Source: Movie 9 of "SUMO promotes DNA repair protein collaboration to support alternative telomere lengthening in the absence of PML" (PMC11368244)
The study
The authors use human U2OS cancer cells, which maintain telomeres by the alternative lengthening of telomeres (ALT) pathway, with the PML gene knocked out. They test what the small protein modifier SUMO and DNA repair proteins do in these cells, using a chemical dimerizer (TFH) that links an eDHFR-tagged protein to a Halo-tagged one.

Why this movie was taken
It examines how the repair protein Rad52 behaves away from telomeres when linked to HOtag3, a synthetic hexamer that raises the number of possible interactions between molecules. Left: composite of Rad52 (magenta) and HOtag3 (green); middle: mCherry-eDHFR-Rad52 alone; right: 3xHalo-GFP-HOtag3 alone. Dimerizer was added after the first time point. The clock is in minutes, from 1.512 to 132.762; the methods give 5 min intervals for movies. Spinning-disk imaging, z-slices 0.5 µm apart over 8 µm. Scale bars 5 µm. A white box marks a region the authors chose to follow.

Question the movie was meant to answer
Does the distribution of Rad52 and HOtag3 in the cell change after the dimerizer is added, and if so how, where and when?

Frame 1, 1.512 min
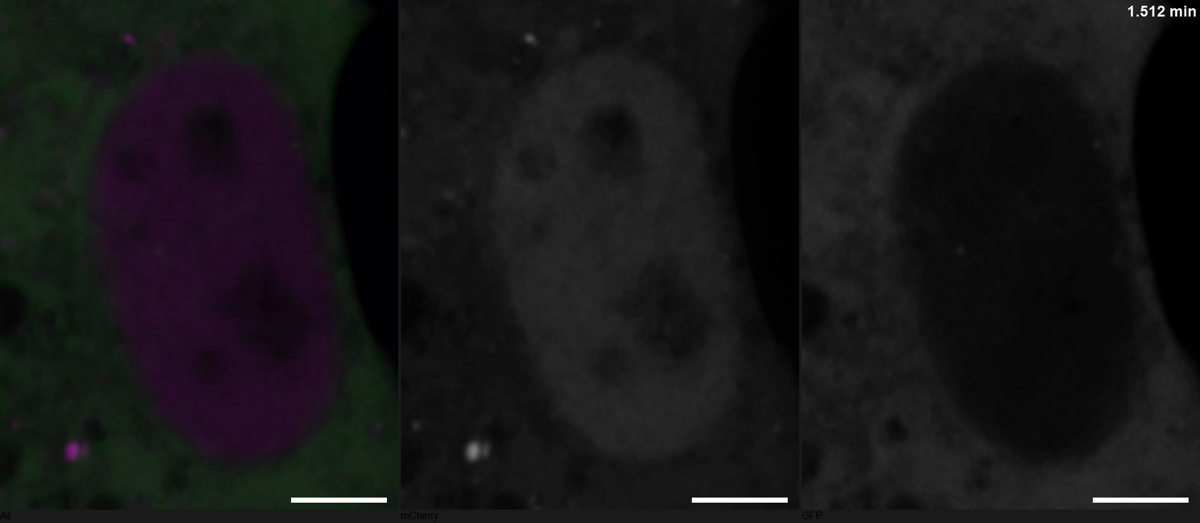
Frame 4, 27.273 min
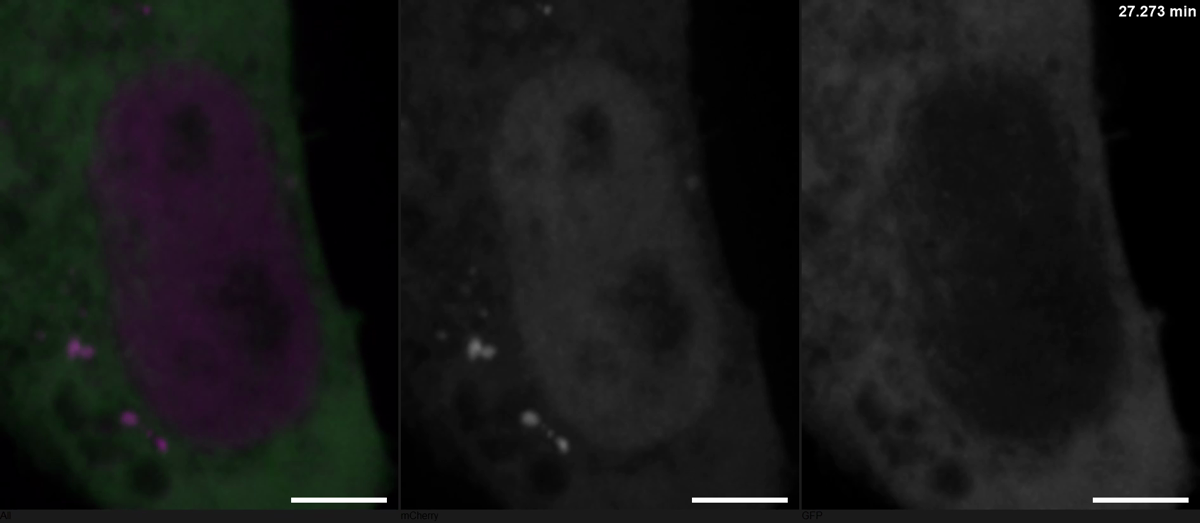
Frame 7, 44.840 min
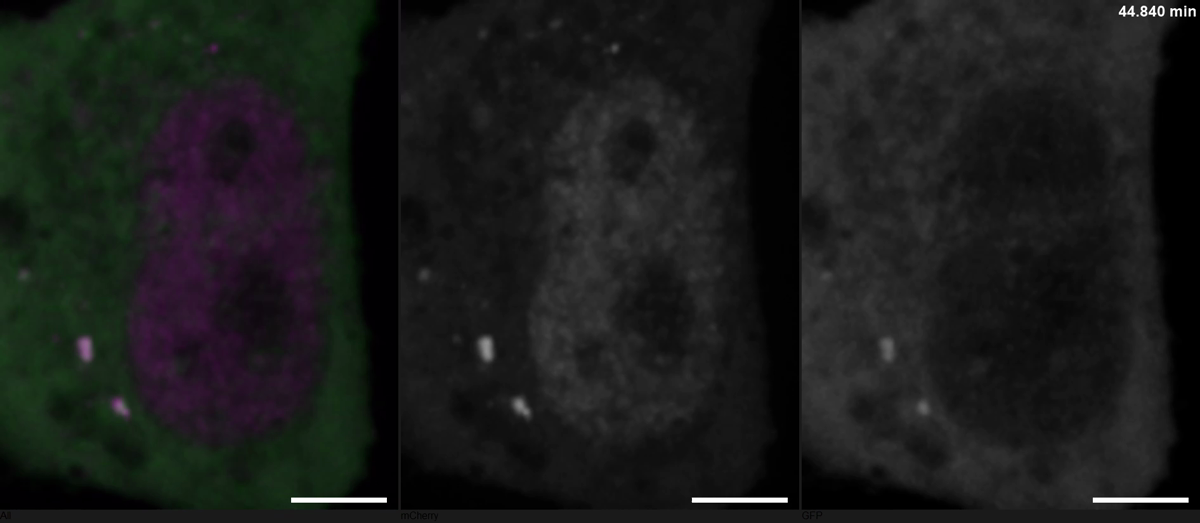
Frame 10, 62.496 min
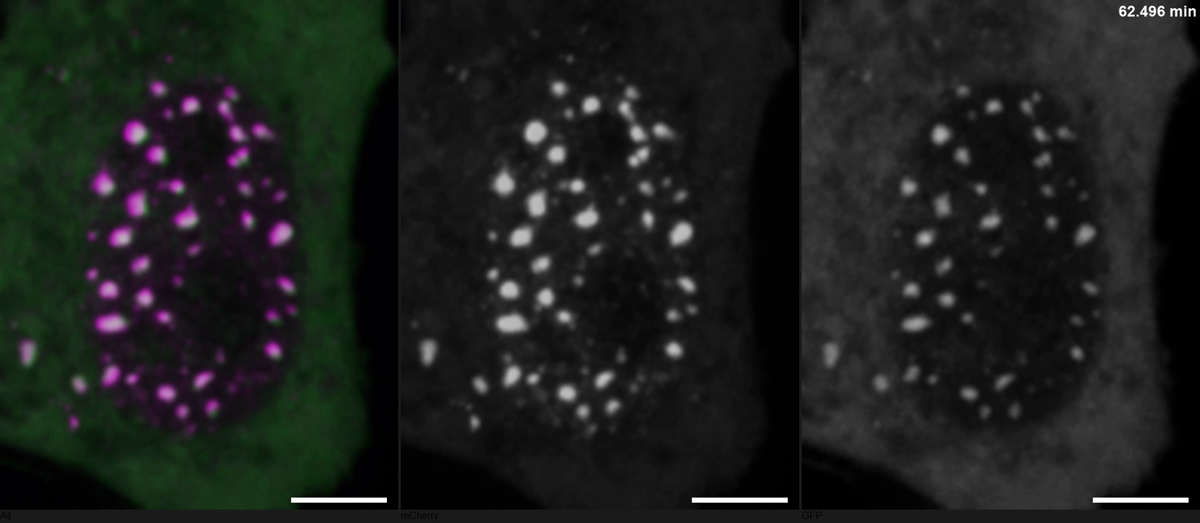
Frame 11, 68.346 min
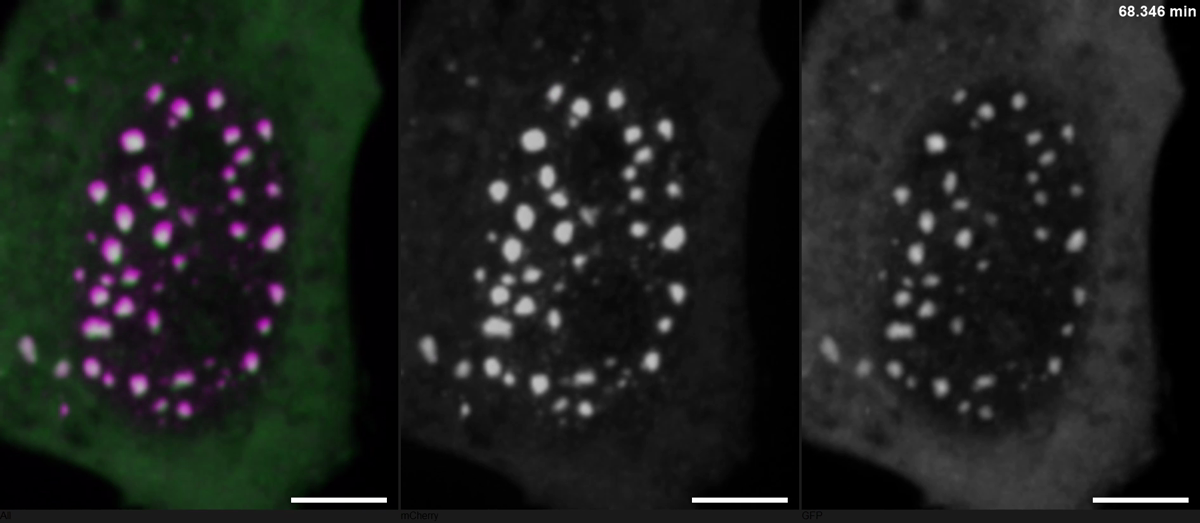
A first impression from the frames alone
HOtag3, first excluded from the nucleus, enters it before Rad52 condenses; entry may set the lag. Frames: HOtag3 is nearly absent from the nucleus in frame 1. Its nuclear level rises from frame 2 on (earlier notes: about 0.4 to about 0.6 of cytoplasm by 33-45 min, about 0.7 at 62 min counting condensates). Rad52 stays near-uniform until frame 7, then condenses within frames 8-10. Established: a hexamer with three Halo domains and a GFP per subunit is far above the passive pore limit, and Rad52 carries a nuclear localization domain. Inference: dimerizer-linked Rad52 carries hexamers in, and the lag is the time needed for nuclear HOtag3 to cross a threshold. The tool would then report nuclear import as well as condensation, which the background does not mention. Blurring of the nuclear outline in frames 5-7 accounts for part of the mid-lag rise.

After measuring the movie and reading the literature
Oligomer tag enters nucleus; import-set delay not supported
In the one cell filmed, a six-part tag that starts mostly outside the nucleus gains modestly (about 1.4-fold relative to the cytoplasm) inside it after the linker drug is added, beginning before droplets appear, but the delay before droplets is better explained by slow action of the drug than by nuclear entry.

The decisive tests cannot be run here: there is no movie without linker, no import-dead Rad52, no z-stack. Everything below rests on 1 cell.

HOtag3 starts mainly in the cytoplasm: nucleoplasm is 0.37 of the surrounding level. The source text says both proteins were diffuse in the nucleoplasm before linking, yet Fig. 5F shows the dark nucleus. The Methods mention an NLS cloned in the construct; whether this cell carries it is unknown.

Nuclear HOtag3 then rises. Its raw total doubles by frame 11 while Rad52 in the same plane is roughly stable. But cytoplasmic HOtag3 also brightens, and after dividing this out the gain is 1.4-1.5-fold. The early part is real enough to keep: by frame 3 the normalised total is up 28%, and Rad52 contrast does not fall as haze would require (1.89 observed, 1.67 predicted). Frames 4-6 are inflated by blur and cytoplasm lying over the nucleus. In sharp frame 8 the normalised total is only 16% up, and the spot-free median is 0.42 against 0.35 at the start. Measurements against entry include a flat darkest zone and a nucleolar shadow that grows in only 1 of 2 nucleoli. So 'enters before Rad52 condenses' is partly confirmed, as a modest change.

Does entry set the delay? No threshold is visible: the normalised nuclear total is nearly flat from frame 3 to 6 and lower in frames 7-8, when condensation starts. The linker itself looks slow. The largest cytoplasmic Rad52 punctum, already bathed in HOtag3, loads strongly only at 39-45 min (1.91-2.02), as nuclear texture begins to change. In Movie 2, with the target already at telomeres, recruitment starts near 20 min and is strong by 30. Both clues have limits. One of 2 puncta is above the random range before drug and several never load. Movies 8 and 10 respond by 13-17 min, and Movie 6 has a gap to 28 min, so an additional import step in Movie 9 is not excluded.

No other movie repeats the pattern: Movie 11 starts nuclear (1.38, rising to 1.90), and Movie 10 is clipped at black.

Judgement: exclusion is seen, entry is modest and likely, carriage by Rad52 is plausible by known piggyback import but untested, and an import-set lag is not supported. Fig. S9C uses mean cell intensity before linking, so reporting the nuclear fraction would be a sensible check, no more.

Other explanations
1. First reader's model: Rad52 carries hexamers in, and nuclear HOtag3 crossing a threshold sets the lag: about 20%. For: the early rise precedes condensation and passes the Rad52 focus control in frames 2-3; faster movies exist. Against: cytoplasm-normalised nuclear total is nearly flat from frame 3 to 6 and lower in frames 7-8, exactly when condensation begins, so no threshold crossing is visible; the early rise comes before puncta show strong linking; one cell gives no dose relation.
2. Focus or shape artefact makes most of the pre-condensation rise: about 15%. For: blurred outline and mottled cytoplasm over the nucleus in frames 5-7; frame 4 matches haze; drop back in sharp frame 8; flat darkest zone. Against: frames 2-3 and 7 Rad52 contrast; nucleoplasm-nucleolus difference above haze prediction.
3. Linker-independent entry (construct NLS, continuing expression, cell contraction): about 10% as sole cause. For: Methods say an NLS was cloned in 3xHalo-GFP-HOTag3; cytoplasmic G brightens too; rise starts before strong linking. Against: marked exclusion in frame 1 is odd for a working NLS.

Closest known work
Nearest opened, for principle: PMC7463951 (passages): piggyback nuclear import through a partner with an NLS, documented for several proteins. Same principle; differs in having no inducible linker, synthetic hexamer or condensate.
PMC11368244 (source, opened): same cell and construct, condensation reported; exclusion visible in Fig. 5F, import not measured.
PMC3641059 PICT (opened, passages): rapamycin-linked bait moves GFP prey to a yeast anchor; same inducible co-translocation logic, membrane anchor instead of nucleus.
PMC8981427 and PMC7268505 (abstracts only): CRTC2 and glucocorticoid receptor enter the nucleus on a signal and form condensates/foci.
Left as new: only that a HOtag3 hexamer can start outside the nucleus and gain modestly there in this assay, in 1 cell. Searches covered open titles and abstracts and ran out; Lackner et al. 2022, the tool's source, was not found or read.

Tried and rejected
Masks from a check swallowed cytoplasm in frames 1-7; discarded for a check. Edge-slope focus test returned NaN. Simulated blur of frame 1 is lateral, not axial, and does not settle focus. A check gave no output; rerun as a check. Withdrawn after a check: 'nuclear total doubles' (1.4-1.5-fold once cytoplasm brightening is divided out) and 'most of the gain comes with condensation' (28% gain by frame 3, before condensates). Puncta as a clean clock for linking: weakened, since 1 of 2 is above null before drug and several never load. Nucleolar shadow as proof of entry: 1 of 2 nucleoli. Movie 10 as a repeat: rejected for black clipping and a three-fold Rad-channel rise.

